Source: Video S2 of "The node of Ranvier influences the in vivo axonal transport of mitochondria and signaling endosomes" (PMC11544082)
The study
The authors image the exposed sciatic nerve of live, anaesthetised mice by confocal time-lapse microscopy and study how two kinds of organelle are distributed and move in motor axons at the node of Ranvier, a short unmyelinated stretch of axon where the axon is constricted, with wider internodes on either side.

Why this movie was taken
It is a representative dual-organelle recording of a single axon from a Mito.CFP mouse, without disease or drug treatment; the linked figure says the axon innervates tibialis anterior muscle. Top panel: Mito.CFP, mitochondria (cyan/blue). Middle: HcT, a fluorescent atoxic tetanus toxin fragment injected into muscle at least 4 h earlier, marking signaling endosomes (magenta). Bottom: overlay. The arrow marks retrograde (towards the cell body) to the left and anterograde (towards the muscle) to the right. Frame interval 1.44 s, 201 frames, acquisition time 4 min 51 s, playback 15 fps, scale bar 10 µm.

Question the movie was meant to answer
Where are mitochondria and signaling endosomes located around the nodal constriction, and how does each behave there over time?

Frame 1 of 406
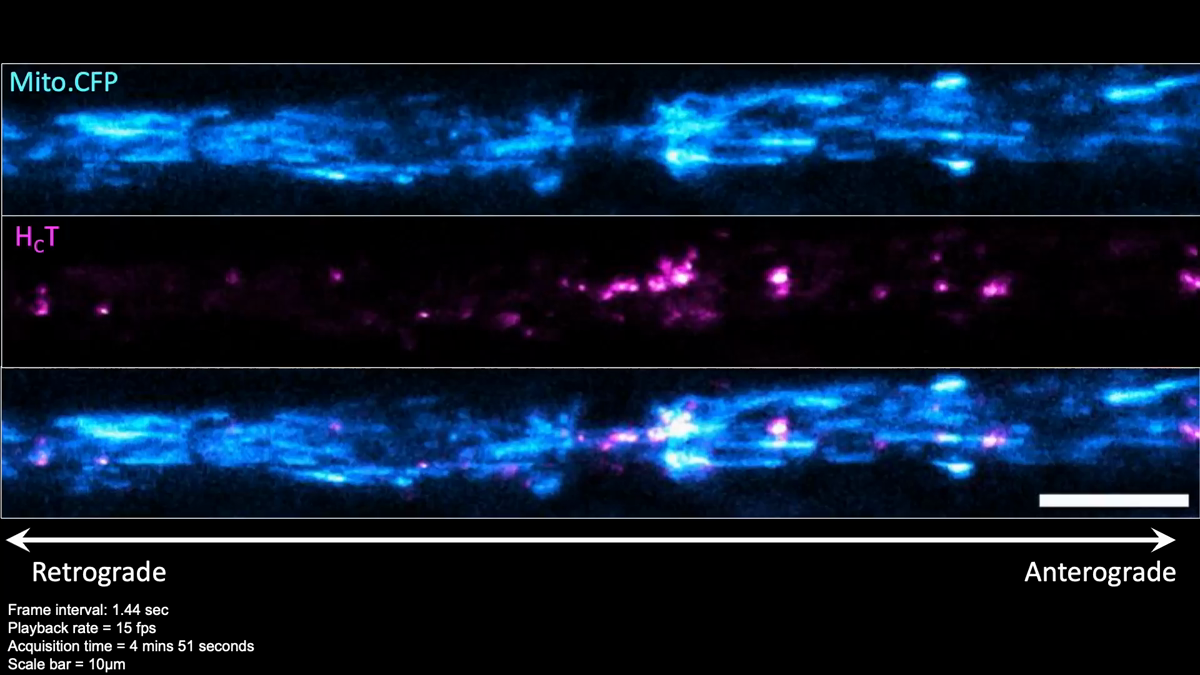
This is one living motor axon at a node of Ranvier, where the myelin is interrupted and the axon narrows, squeezing all its microtubule traffic through a thin neck. Motor terminals in muscle take up HcT into signaling endosomes, which in motor neurons generally are carried by cytoplasmic dynein toward the cell body, along with neurotrophins and their receptors. Mitochondria travel both ways, on kinesin-1 or dynein, but in mature axons most are parked at any moment, supplying ATP locally. The recording asks whether the constriction arranges or slows these two cargoes differently.

At the start, mitochondria pack both internodes as elongated profiles lying along the axon, and thin to a faint strand through the roughly 5 µm neck. They are especially dense at its muscle-side mouth. Signaling endosomes are scattered as separate puncta through the internodes but cluster at that same mouth and string into the neck, with few at the cell-body side. Since these endosomes come from the muscle, that is the side where they would enter, so the cluster probably reflects slowing or pausing there. One frame cannot show motion, however, and overlap in the overlay may only mean crowding within the optical section, not contact between the organelles.

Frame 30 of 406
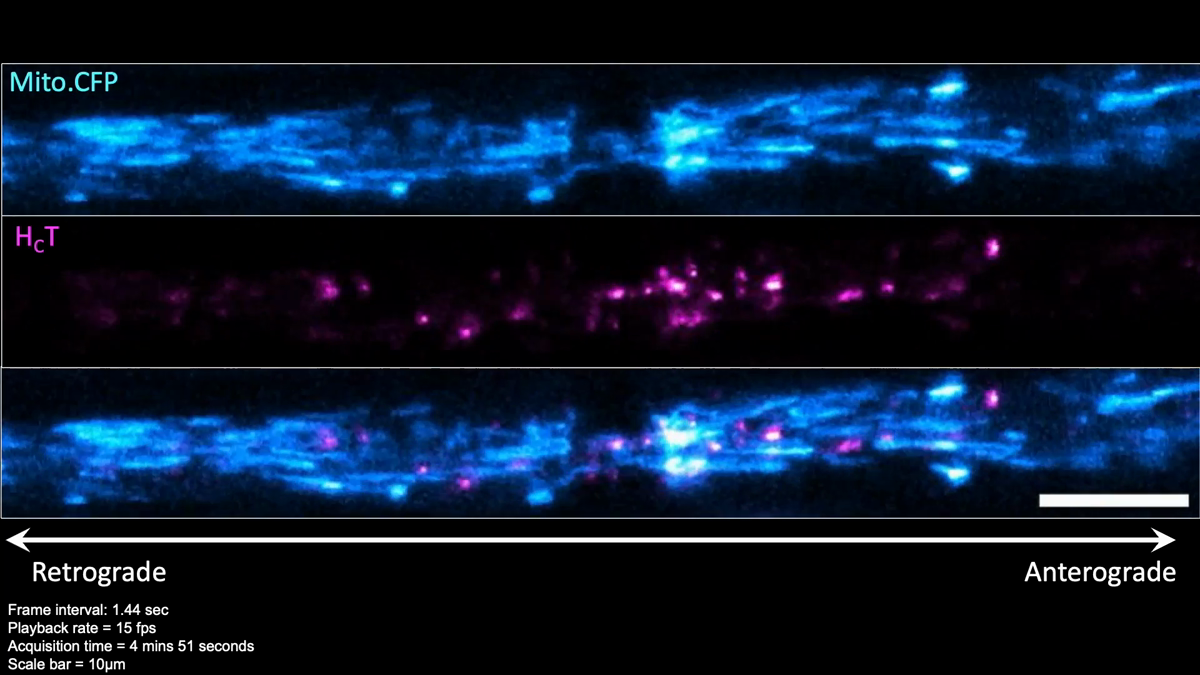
Signaling endosomes are now moving toward the cell body, as dynein cargo should, but in bouts rather than at a steady pace. In about 20 seconds, a bright endosome, probably one that had just come through the neck, appears at its cell-body side, runs into the internode at roughly 2 µm/s, then slows to about 0.5 µm/s. Another travels in along the axon's edge from the muscle side at about 1 µm/s. Others hardly move, including a small one in the cell-body-side internode and a bright one about 9 µm short of the node on the muscle side.

The cluster at the muscle-side mouth persists while the string in the neck breaks up and re-forms. This supports the earlier idea of pausing there, with the neck remaining passable. Microtubule crowding or motor detachment could cause the pauses; the movie cannot separate them.

Most mitochondria hold their positions, so they appear anchored, but not all do. In the last 4–5 s a thin mitochondrial profile pushes into the neck from the cell-body side, its tip advancing from frame to frame toward the muscle, as kinesin-driven cargo would. A focus shift should brighten it in place rather than carry its tip forward.

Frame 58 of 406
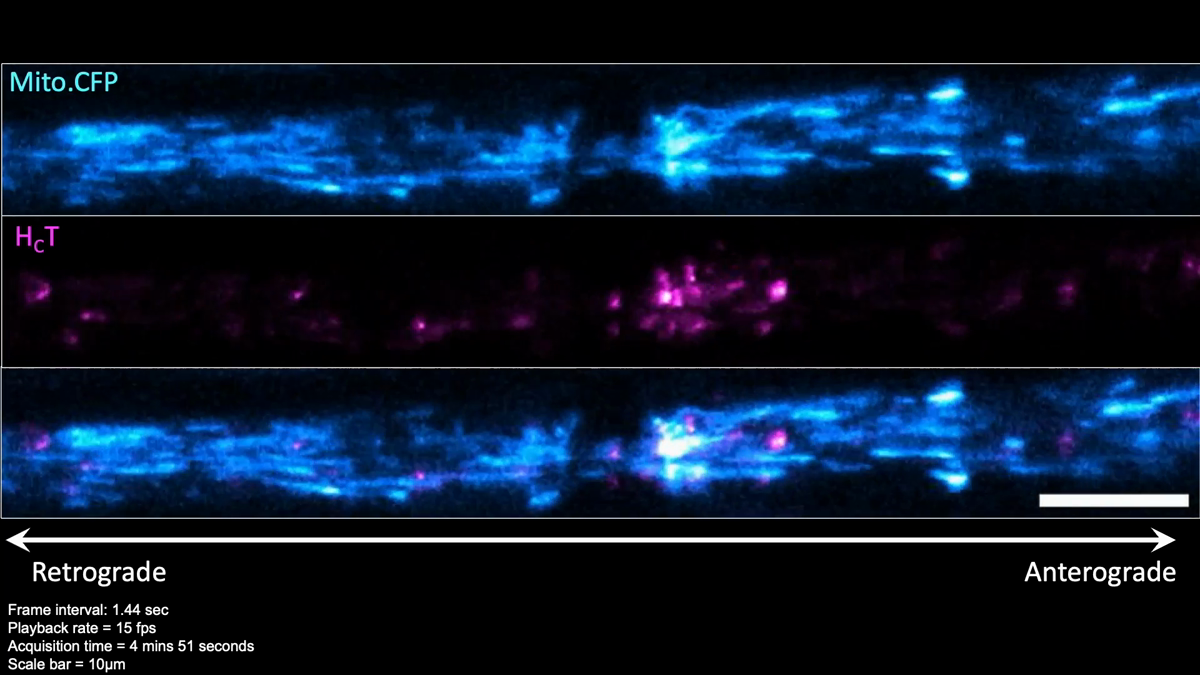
Signaling endosomes keep arriving from the muscle side and stall before they reach the neck, which strengthens the case for pausing on entry. The endosome near the axon's edge speeds up to about 2 µm/s, then slows beside the bright one that has stayed parked about 9 µm from the neck. A more elongated profile, perhaps several endosomes close together, converges there more slowly. The group then loosens, leaving one bright endosome and dimmer signal, while the cluster at the mouth persists; signal trails from the parked site toward the mouth, so some cargo probably moved on, but identities are lost in the crowd.

The internode stretch behind them is now nearly empty, with new endosomes only farther toward the muscle, so supply is uneven. Beyond the node, the brighter puncta have mostly cleared, probably by running toward the cell body.

Most mitochondria keep their arrangement, but one now crosses the node toward the muscle. The thin profile that had entered the neck slides on, lies bright and compact in the muscle-side half about 6 s later, then merges with the dense edge. The whole passage takes roughly 12 s, near 0.5 µm/s, so the constriction admits mitochondria as well as endosomes, here in the opposite direction.

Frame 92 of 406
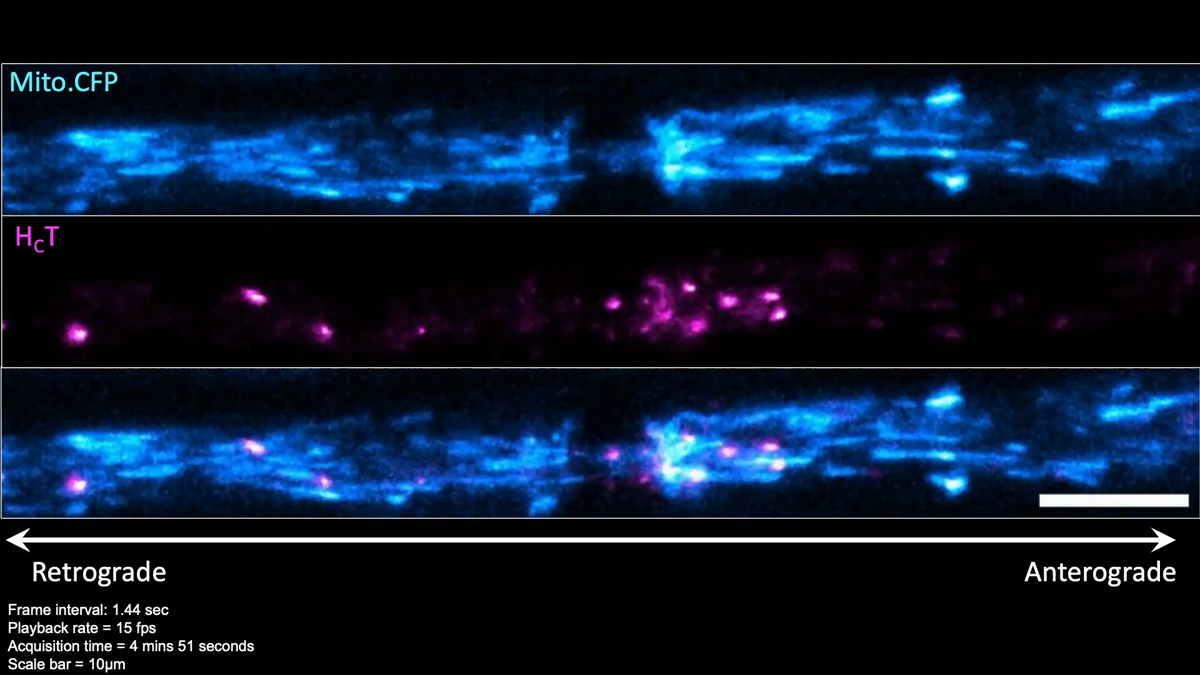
The node is now letting signaling endosomes through in a burst. For roughly the first 8 s the cell-body-side internode nearly empties while a punctum inside the neck brightens. A bright endosome then appears just beyond the neck, leaving a dimmer one behind. It creeps at about 0.4 µm/s before its identity is lost among several endosomes running toward the cell body, some probably above 2 µm/s. A punctum stays at the same place in the neck throughout, so endosomes also pause inside the constriction, either one long-parked endosome or successive occupants.

On the muscle side, an endosome idles for about 8 s, restarts slowly, then reaches about 1.7 µm/s and apparently stops beside the endosome parked short of the node, where two now sit. Repeated stopping there suggests a local obstacle or weaker dynein engagement. The mouth cluster loosens into separate puncta but is not exhausted, perhaps because arrivals replenish it.

Mitochondria keep their dense muscle-side edge and none clearly crosses the neck in this interval, yet some are travelling in the internode. On the muscle side, one slides about 10 µm toward the node at roughly 0.6 µm/s, and behind it a longer, brighter one comes in from farther out in the same direction. These are retrograde runs among neighbours that stay put, so a motile minority shares the axon with a parked majority.

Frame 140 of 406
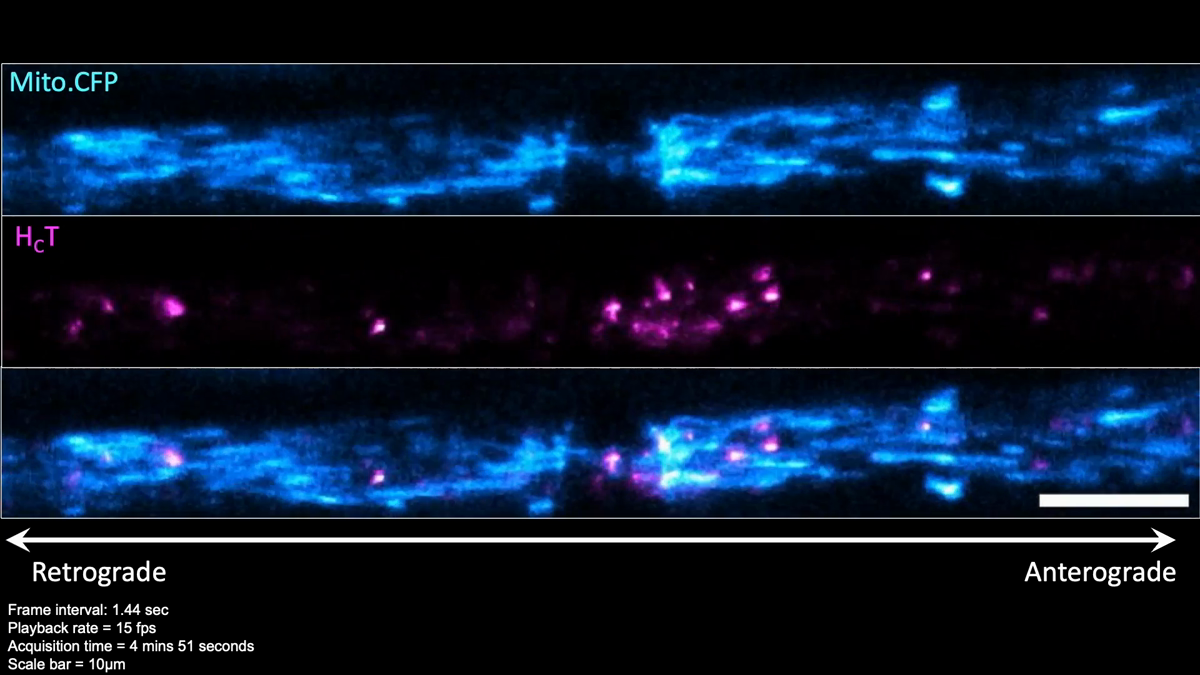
Signaling endosomes are leaving the node one after another. One at the neck's cell-body side early in this 35 s interval apparently runs on at a fairly steady 1.5–1.7 µm/s. About 17 s later another appears at the same exit, covers only 3–4 µm in 6 s, then runs nearly 10 µm in the next 6 s. This fits dynein working well in the wider internode, with the constriction delaying cargo. Not all exported cargo keeps going, however: one endosome stops about 33 µm beyond the neck and stays there. The neck is rarely empty and now holds a brighter spot, probably more than one endosome.

On the muscle side, a bright arrival covers about 8 µm at 1.5 µm/s before fading into dimmer signal. Two stopping places, about 6 and 9 µm short of the neck, stay occupied for most of the interval. A separate endosome creeps at 0.1–0.3 µm/s about 20 µm from the neck, so slowing is not confined to the node.

Most mitochondria stay in place, but the long one from the muscle side keeps running toward the node at about 0.7 µm/s, then halts some 13 µm short of it for the last 11–12 s. In the cell-body-side internode another moves about 12 µm the opposite way at 0.6 µm/s. Mitochondria therefore travel in both directions here, and they too stop and start.

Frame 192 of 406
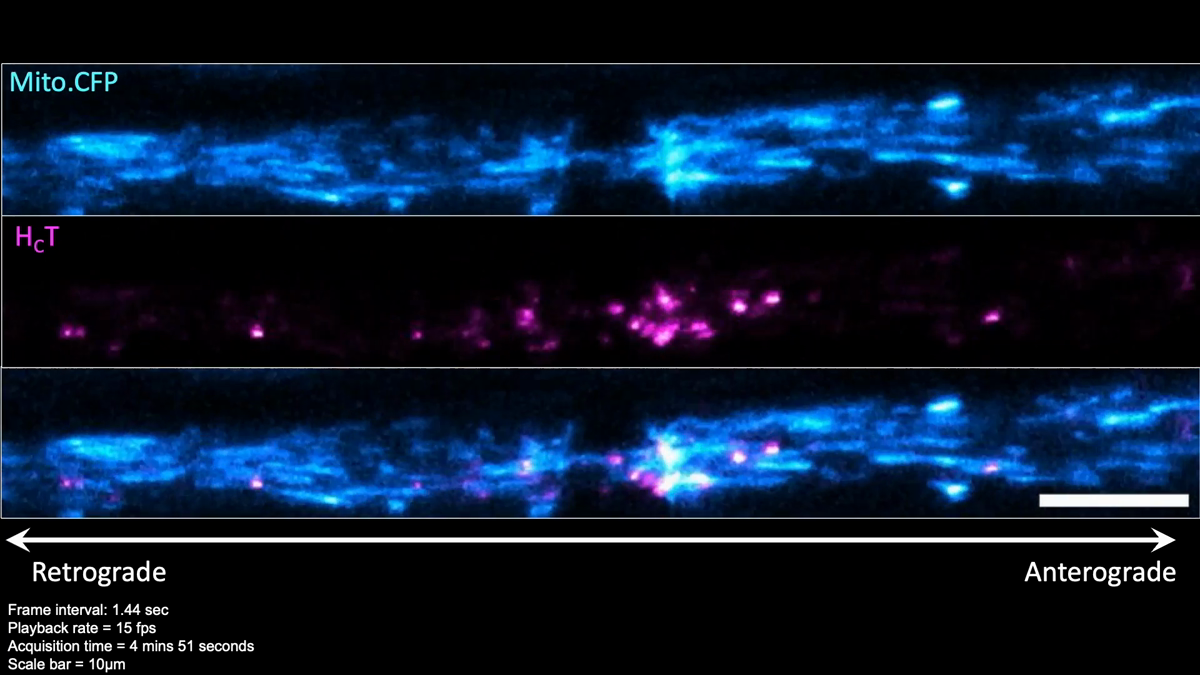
The node now delays signaling endosomes on both sides and inside it, without blocking the route. The bright spot in the neck becomes a single punctum as another endosome appears at the cell-body-side exit, supporting the earlier guess that it held more than one. A punctum keeps that place in the neck for the full 37 s, while a second endosome reaches the exit about 12 s later, so cargo probably slips past a stalled neighbour.

About 3 µm beyond the exit, an endosome parks for the last 30 s. Farther on, another still runs at about 1.6–1.9 µm/s, and one reverses: a punctum moves about 7 µm toward the muscle at roughly 1.2 µm/s, then parks 20 µm beyond the neck. HcT carriers are known to include a minority of anterograde movers (PMC7116510), so this one may have engaged kinesin.

On the muscle side, two endosomes remain parked about 6 and 9 µm from the neck, and the mouth cluster fluctuates but persists. Such repeated stopping places suggest local features of the track or cytoplasm.

Most mitochondria stay put, but mitochondrial signal slides through the neck toward the muscle over about 25 s and joins the dense edge, near 0.2 µm/s, probably a second crossing. Another leaves the exit region the other way at about 0.5 µm/s.

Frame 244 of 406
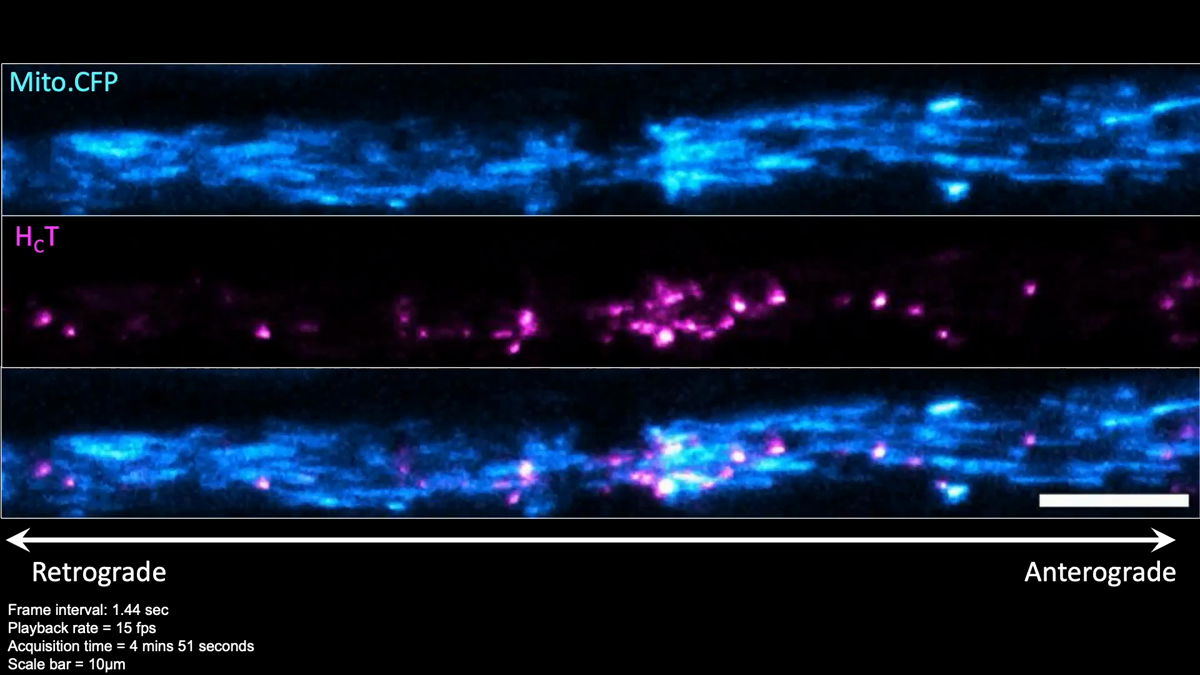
Muscle-side supply resumes as a new wave of signaling endosomes reaches the node, and the internode stretch leading to it, almost empty about 12 s into this 37 s interval, now holds at least four. One endosome approaches at about 1 µm/s and apparently joins the pair parked about 6 and 9 µm from the neck. A later one starts at a similar speed, then slows to roughly 0.6 µm/s near the same place. Another seems to wait about 6 s much farther out, then resume. Bouts of running and stopping therefore occur along the whole axon, but cargo accumulates mostly around the node.

Inside the neck, one endosome creeps from the middle to the exit at only about 0.2 µm/s while a second punctum stays where it was, direct support for cargo slipping past a stalled neighbour. Signal persists, then brightens, at the stopping place about 3 µm beyond the exit. The mouth cluster spreads toward the neck and the parked pair, probably because arrivals outpace clearance. The endosome 20 µm into the cell-body-side internode barely moves throughout, so a long pause needs no constriction.

Most mitochondria keep their arrangement, but one approaches the node from the cell-body side at about 0.2 µm/s, and its tip is now entering the neck.

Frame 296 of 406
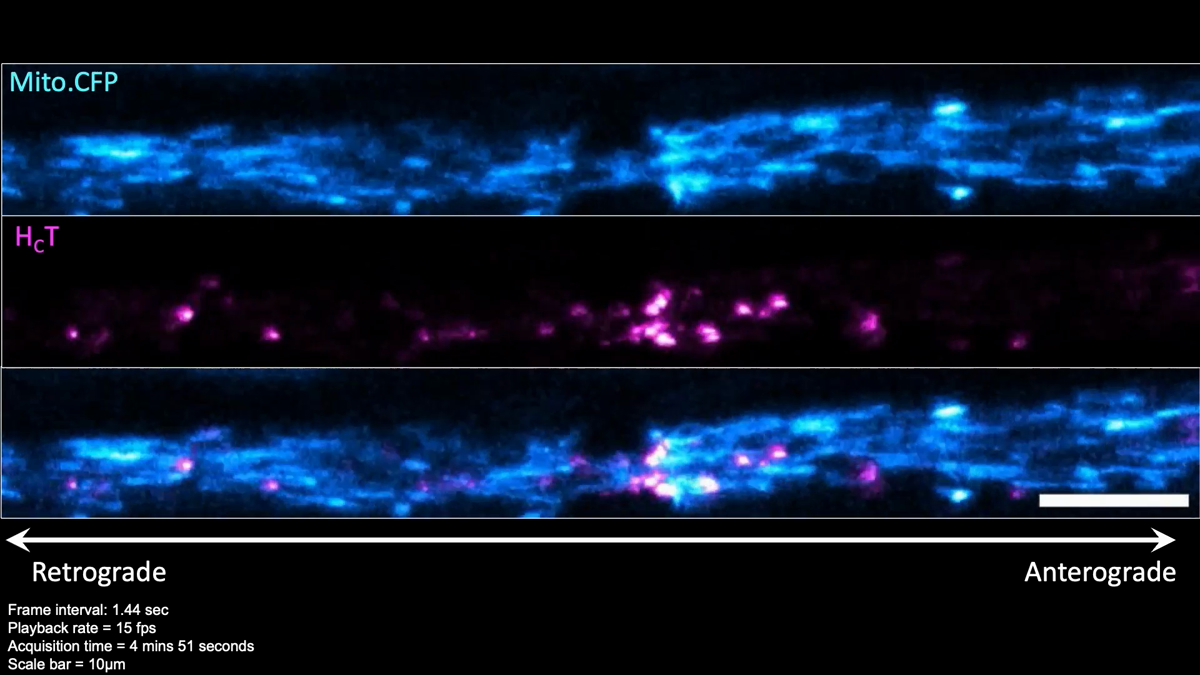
Signaling endosomes that had collected just beyond the neck now leave together, so output past the node comes as a pulse. Signal stays at the stopping place about 3 µm past the exit for roughly 12 s, then about five puncta appear there and farther along. The stretch has largely cleared some 12 s later. One bright endosome, apparently from this group, moves at about 1 µm/s, then 1.5 µm/s, passing the endosome still parked about 20 µm out. A stalled cargo therefore does not block its neighbours, probably because parallel microtubules are available. Near-simultaneous release hints at a shared local change, but chance or fresh arrivals could explain it.

On the muscle side, the slow arrival stops beside the parked pair, as expected. Supply then lapses until another endosome appears, probably running at about 2 µm/s. The mouth cluster contracts toward the neck's rim but persists, so clearance stays incomplete even when few arrive.

A mitochondrion now crosses the node toward the muscle. It detaches from the cell-body-side edge as a short, separate profile within about 5 s, passes the middle of the neck by about 10 s and merges with muscle-side signal at about 25 s, a speed near 0.2 µm/s. It is slower than most endosomes, while most of its neighbours hold their arrangement.

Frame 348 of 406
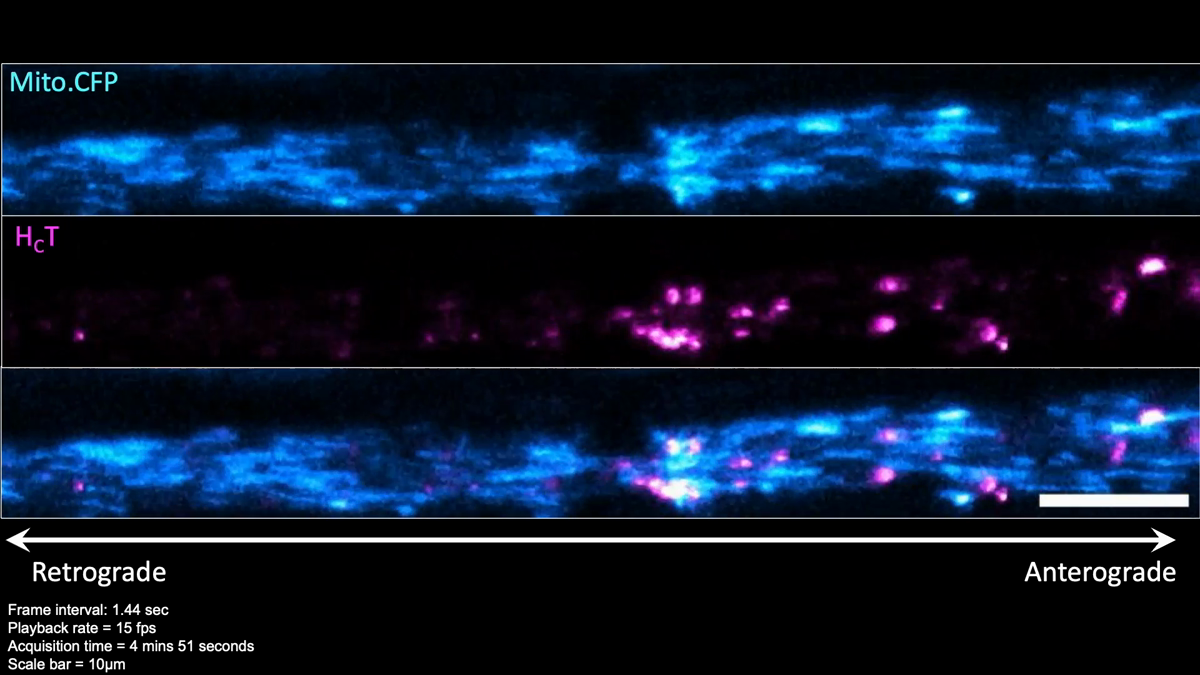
The axon receives its densest muscle-side wave yet while output past the node dwindles, so endosome traffic is uneven on both sides. For roughly 20 s the far internode stays almost empty; then several endosomes enter, and at least six now occupy it. One bright endosome runs at about 1.7 µm/s, then 1.2, then 0.5, slowing some 15 µm before the neck. Deceleration therefore can begin well outside the constriction, perhaps from weaker dynein engagement or local crowding.

The stopping places about 6 and 9 µm out stay occupied, and the mouth cluster repeatedly extends into the neck without emptying. These arrivals have not yet reached it, so they cannot explain its persistence here.

On the cell-body side, the endosome parked 20 µm out restarts after about 6 s and runs toward the cell body at roughly 1.4 µm/s, so the stall, which had lasted some 90 s, was reversible. Another about 33 µm out, parked since much earlier, stays as bright cargo passes.

Mitochondria keep their dense muscle-side edge, but they also move. A long one slides about 12 µm down the cell-body-side internode toward the node at 0.6 µm/s, and other mitochondrial signal moves through the neck into its muscle-side half over some 20 s, probably another crossing.

